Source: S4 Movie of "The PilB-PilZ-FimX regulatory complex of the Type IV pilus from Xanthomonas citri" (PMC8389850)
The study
The authors study proteins of the type IV pilus, a surface filament that can extend and retract, in the citrus canker bacterium Xanthomonas citri. They combine protein structures and biochemistry with microscopy of live cells in which pilus proteins carry fluorescent tags.

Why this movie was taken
It is one of four control movies of tagged strains. In this strain the chromosomal gene for PilQ, the outer membrane channel subunit of the pilus machinery, was replaced by a PilQ-msfGFP fusion; no pilus gene was deleted. The movie is a single greyscale transmitted-light panel (captioned bright field; the methods describe phase contrast), so the msfGFP signal is not shown and bacteria look dark on grey. Cells were spotted on a thin slab of KB-agar (1%) with 2 mM CaCl2 and grown 4 to 6 h before imaging. The printed clock (hh:mm) runs from 00:00 to 07:40 over 47 frames, about 10 min apart if evenly spaced. Scale bar 10 µm.

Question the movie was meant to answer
How do cells carrying the PilQ-msfGFP fusion behave on a semisolid surface over several hours, individually and as a group?

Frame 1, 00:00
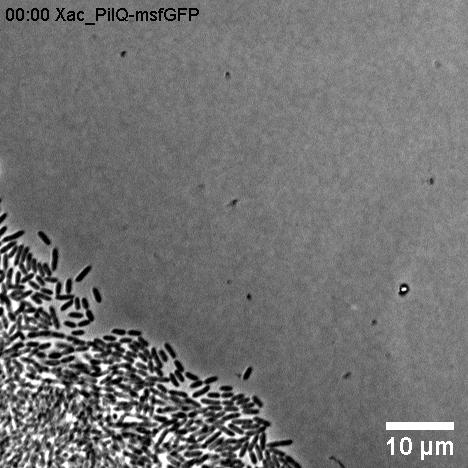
These rod-shaped *Xanthomonas citri* cells, mostly 2 to 3 µm long, form the margin of a colony growing on soft agar. In type IV pilus systems generally, an inner-membrane platform and the ATPase PilB assemble pilin subunits into a filament that leaves the cell through the PilQ ring in the outer membrane. The tip attaches to the surface or to a neighbour, and retraction, usually powered by PilT, drags the cell forward: twitching motility. Here PilQ-msfGFP replaces native PilQ, so every pilus must pass through a tagged channel. If the fusion works, cells should crawl, leave the edge and rejoin it, and the group should spread actively. If it blocks the channel, growth and division alone would push the colony outward.

After 4 to 6 h of growth, the colony interior is crowded and its overlapping cells suggest more than one layer, while the rim thins to a single layer of distinguishable rods. Neighbours align side by side in places, but the margin is ragged, with loosely spaced, variously oriented cells and a few standing apart on bare agar, none more than about 2 to 3 µm out. Pilus-driven movement probably helped scatter them, but a single still cannot show motion or exclude displacement during growth or spotting. Some longer rods, up to about 4 µm, are probably nearing division.

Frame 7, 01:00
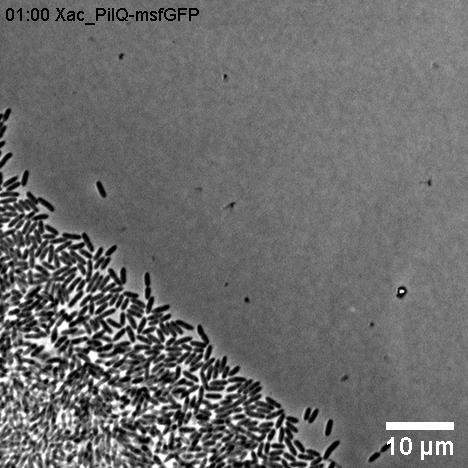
The bacteria at the margin are actively rearranging while the colony grows outward, which supports the earlier guess that movement scatters them. Rods repeatedly leave the edge, cross bare agar and are replaced by others. A loose string of cells reached out of the bay in the margin by 00:20, had broken into separated rods by 00:30, and was mostly gone from the open agar by 00:40. Neighbours cannot push cells across such gaps, so pilus extension and retraction through PilQ-msfGFP probably pull them, although a flagellum or surface fluid could contribute. Movement looks intermittent: one isolated rod barely shifted for 20 minutes, lay about 3 µm farther out by 00:30 if it is the same cell, and was gone by 00:40.

As a group, the cells filled the bay and pushed the edge roughly 4 to 8 µm outward, widening the rim of distinguishable rods. Division probably supplies the extra cells and motility redistributes them. At 10-minute sampling, individual identities and speeds are mostly lost.

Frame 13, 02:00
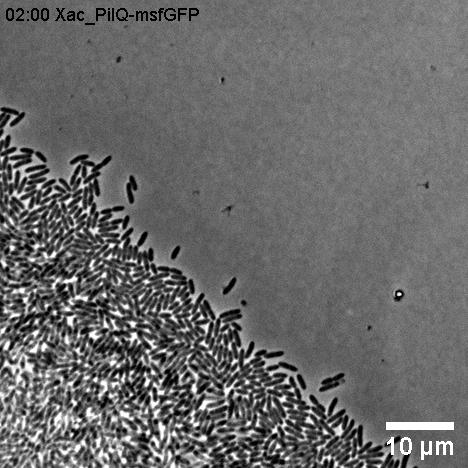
The colony keeps expanding by combining growth with cell exchange at its edge, and the cells ahead of the margin now look like small gathering points. A lone rod about 7 µm out stayed almost still from 01:00 to 01:20, by which time several rods had collected beside it. Division in 20 minutes could not yield that many, so most probably crawled from the colony. Pili through PilQ-msfGFP may have hauled them in by gripping agar or the neighbour itself, although chance encounters could also explain it. The raft shuffled its members, and by 02:00 the advancing margin had reached it. Elsewhere, another rod stood far out at 01:40 and 01:50, then was gone from that spot by 02:00, again suggesting pause and movement.

The edge advanced roughly 5 to 8 µm, much as before. Behind it, cells closed the interior gaps and packed into side-by-side patches, while the crowded, overlapping zone moved outward. Division probably drives this filling, so the rate of spread alone cannot isolate the pilus contribution.

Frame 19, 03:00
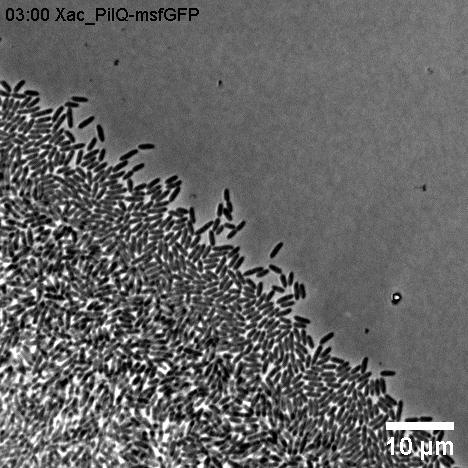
The bacteria send out cells in bursts, so the margin alternates between compact and ragged while the colony advances another 6 to 8 µm. By 02:10 to 02:20 most outliers had rejoined the group or been overtaken, leaving a fairly smooth front. Lone rods then reappeared ahead of it, and by 02:40 a few sat together off the edge, some of which may be sisters of one division. The clearest burst came between 02:50 and 03:00, when roughly ten loosely spaced cells fanned out about 5 µm onto agar that had been empty. Division could not supply that many in ten minutes, so cells must have moved, probably by pilus retraction through PilQ-msfGFP. They went out as a cluster, perhaps because pili also grip neighbours.

Behind them, neighbouring rods pack into side-by-side patches that keep reshuffling, and the overlapping layers follow the front outward. Growth probably supplies this pressure, while motility loosens the rim.

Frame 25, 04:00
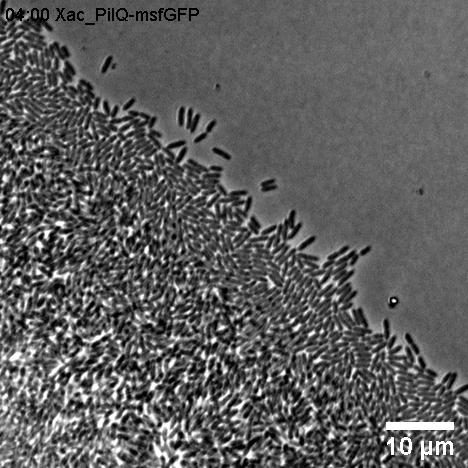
The colony advances another 7 µm or so, and its scouting cells still rarely get away: they loosen from the rim, regroup and are reabsorbed. The burst seen at 03:00 was tighter by 03:10, while about five rods now stood together 4 to 5 µm off another part of the edge. By 03:20 the burst had largely merged with the margin and only a few rods stood apart, including a side-by-side pair. New strings of loose cells appeared by 03:40, and by 04:00 three parallel rods, a close pair and several singles lay ahead of the edge. Sisters normally separate end to end, so side-by-side grouping suggests that cells slid alongside one another, perhaps through pili on neighbours, although sisters can also fold together after division. Continued exchange suggests that PilQ-msfGFP still supports pilus function.

The overlapping layers, already present deep in the colony at 03:00, spread outward over ground where single rods could still be told apart. Growth in the packed zone probably squeezes bacteria into extra layers, while the front keeps a thinner, aligned band that moves outward with it.

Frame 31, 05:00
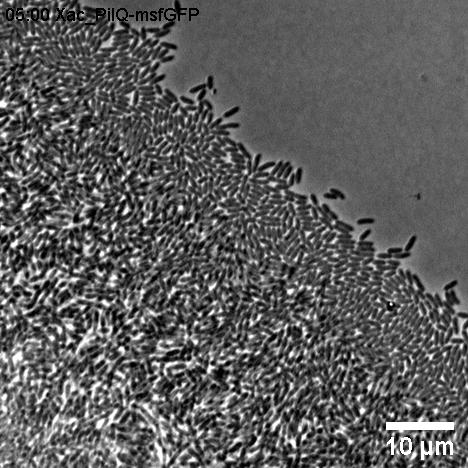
The colony keeps overtaking its own scouts, and the front advances by roughly 5 to 9 µm depending on place, about the same average pace as the hour before. A particle on the agar gives a fixed reference: it lay about 4 to 5 µm ahead of the edge at 04:00, was surrounded by about 04:20 to 04:30, and now sits about 5 to 6 µm behind. The cells flowed around it while it hardly moved.

By 04:20 about three rods stood well off the margin. They stayed together, changing from a V-shaped cluster to a nearly end-to-end chain by 04:40, and the margin had reached them by 04:50. Such regrouping fits pili pulling on neighbours or agar through PilQ-msfGFP, although growth and division could also pivot touching cells. Further along, cells built a ragged lobe from 04:40, leaving a bay beside it, so the advance is locally uneven.

In the multilayered interior, cell arrangements change every ten minutes, suggesting that packed bacteria still move. Growth pressure or motility could cause this, and focus shifts probably exaggerate it.

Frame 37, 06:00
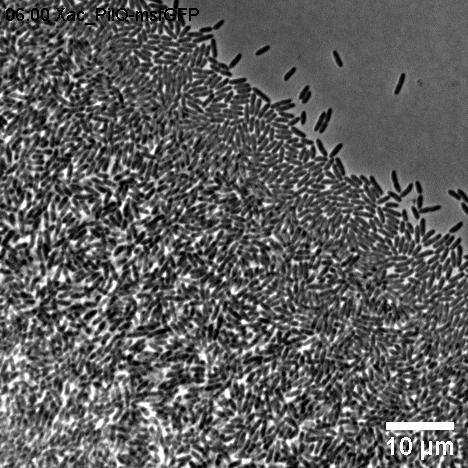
The bacteria now get well clear of the colony, farther than at any earlier time. The margin stayed fairly compact until 05:20, when its earlier outliers had mostly been absorbed. By 05:30 rods were again detaching, one already about 8 µm out, and by 05:40 a lone rod, possibly the same cell after a move of about 7 µm, stood roughly 14 µm from the edge. By 06:00 single cells stood about 5, 9 and 13 µm out. Growth pressure cannot carry isolated rods over bare agar, so pili extending and retracting through PilQ-msfGFP probably do, though flagella or surface fluid remain possible.

Movement is uneven between cells. The nearest and the farthest of the three shifted by less than 2 µm from 05:40 to 06:00, whereas the middle one seems to have stepped outward by about 4 to 6 µm per interval, if it is the same rod. Pilus activity probably switches on and off in each cell, but contact with the agar may differ too.

Growth still carries the main front forward, by roughly 6 to 8 µm. Cells have reached a second fixed speck on the agar, and the multilayered zone follows behind.

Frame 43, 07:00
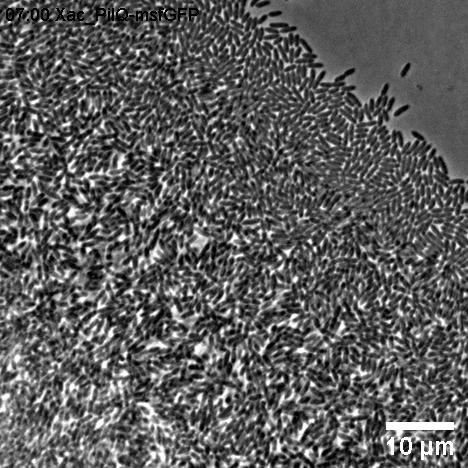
One bacterium completes division out on bare agar, and its sisters then part, which separates growth from movement within a single lineage. The farthest scout moved about 2 µm by 06:10, then stayed nearly still, reached about 4 µm with a waist by 06:20, and was two end-to-end rods of about 2 µm by 06:30. Both sisters were still in line at 06:50; at 07:00 only the outer one remains. The inner sister probably moved toward the colony. It may be the rod at the tip of a lobe that now reaches out from the edge, about 2.5 µm from where the sister lay, or another rod about 4 µm from that spot, although both could be colony cells. Elongation would not shift a sister toward the colony like this in ten minutes, so pilus retraction through PilQ-msfGFP, pulling on the agar or on the approaching cells, is the likely cause. A cell can evidently stop travelling and still grow and divide.

Most other scouts rejoined or were overtaken by 06:30, and the front advanced roughly 8 to 10 µm. Inside the colony, small pale gaps persist from 06:40 while neighbours rearrange, perhaps cell-poor pockets, though focus affects their visibility.

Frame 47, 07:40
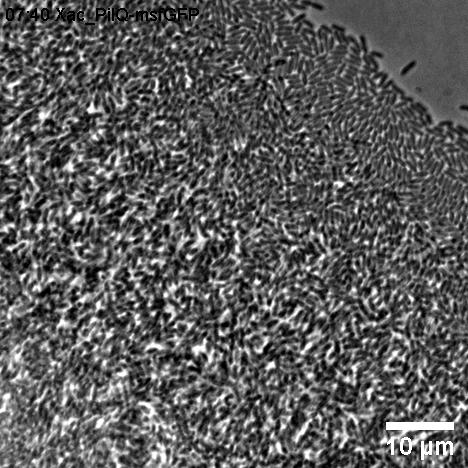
The colony catches up with its most persistent scout mainly by moving toward it, as the scout itself has nearly stopped travelling. That rod stays within about 1 µm of its 07:00 position, lengthening from just over 2 to nearly 3 µm and pivoting slightly, so it is growing but making little net progress. Its pili may be idle, or pulling without freeing it. The lobe facing it flattened by 07:10. Other rods loosened by 07:20 and were mostly absorbed by 07:40, leaving a compact edge about 3 µm away.

The front advanced about 4 to 5 µm in 40 minutes, within its usual pace. The pale interior gaps stayed in place; one became smaller and the others barely changed. Deeper cells therefore probably are not carried outward bodily; growth near the rim may feed most of the spread, while interior growth adds overlapping layers.

Overall, repeated exchange at the edge suggests that PilQ-msfGFP supports twitching, but proof would need a comparison with pilus-deficient cells. Elsewhere, pilus mutants of *X. citri* and related species generally twitch less yet spread more (PMC13507683), so individual crawling is better evidence of pilus function than the pace of the front.

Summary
A colony of *Xanthomonas citri* spreads by two coupled processes: growth supplies cells, and individual motility redistributes them at the rim. In type IV pilus systems generally, pili emerge through PilQ, attach and retract; here the only PilQ is the msfGFP fusion. At 00:00 the colony had a crowded interior and a ragged, single-layer rim. From 00:20 rods crossed bare agar, paused, regrouped and rejoined. About ten cells fanned out between 02:50 and 03:00, and their cluster had largely merged by 03:20. By 05:40 a single cell stood about 14 µm out. It then nearly stopped, lengthened, divided by 06:30, and had lost its sister from its side by 07:00. Another burst loosened by 07:20 and was mostly absorbed by 07:40. Meanwhile the front advanced roughly 55 µm in total, and overlapping layers followed behind a persistent thin rim. Growth probably drives most of this advance, with motility keeping the edge fluid.

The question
The movie answers it partly. It clearly shows that cells carrying PilQ-msfGFP move individually and intermittently: they leave the edge, stop, cluster side by side and rejoin (00:20 to 00:40, 02:50 to 03:20, 05:30 to 06:30). As a group they form a cohesive, expanding colony with a shifting rim and multilayered interior (00:00 through 07:40). Isolated cells crossing bare agar cannot be explained by pushing alone, so the fusion is probably functional. The movie does not show pili, contains no wild-type or pilus-deficient strain, and samples too sparsely for speeds. It therefore cannot prove pilus dependence or show whether the fusion works as well as native PilQ. The pace of the front cannot settle it, because pilus mutants of *X. citri* and relatives generally twitch less yet spread more (PMC13507683).

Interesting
1. The edge alternates between loose and compact, with cells leaving together (03:00, 04:00, 06:00) and then being absorbed. Pili gripping neighbours could coordinate departure and return, or the surface fluid could vary. I am confident of the alternation, unsure of the cause. Imaging every few seconds with labelled pili, in *pilA* and flagellar mutants, would test this.

2. Scouts can stop travelling yet keep growing (06:10 to 06:50, 07:00 to 07:40). Pilus activity may be switched off in some cells or around division, or the agar may hold them. I am confident of the arrest and of the division, and less so of the sister's path. Lineage tracking with fluorescent PilB or PilT could test it.

3. The front advances about 6 to 9 µm per hour without any lasting acceleration or slowing although the colony enlarges, suggesting that only growth near the rim pushes it. I am fairly sure of the pace, less of the reason. Tracking sparse labelled cells and measuring growth by depth, with and without pili, would separate the contributions.

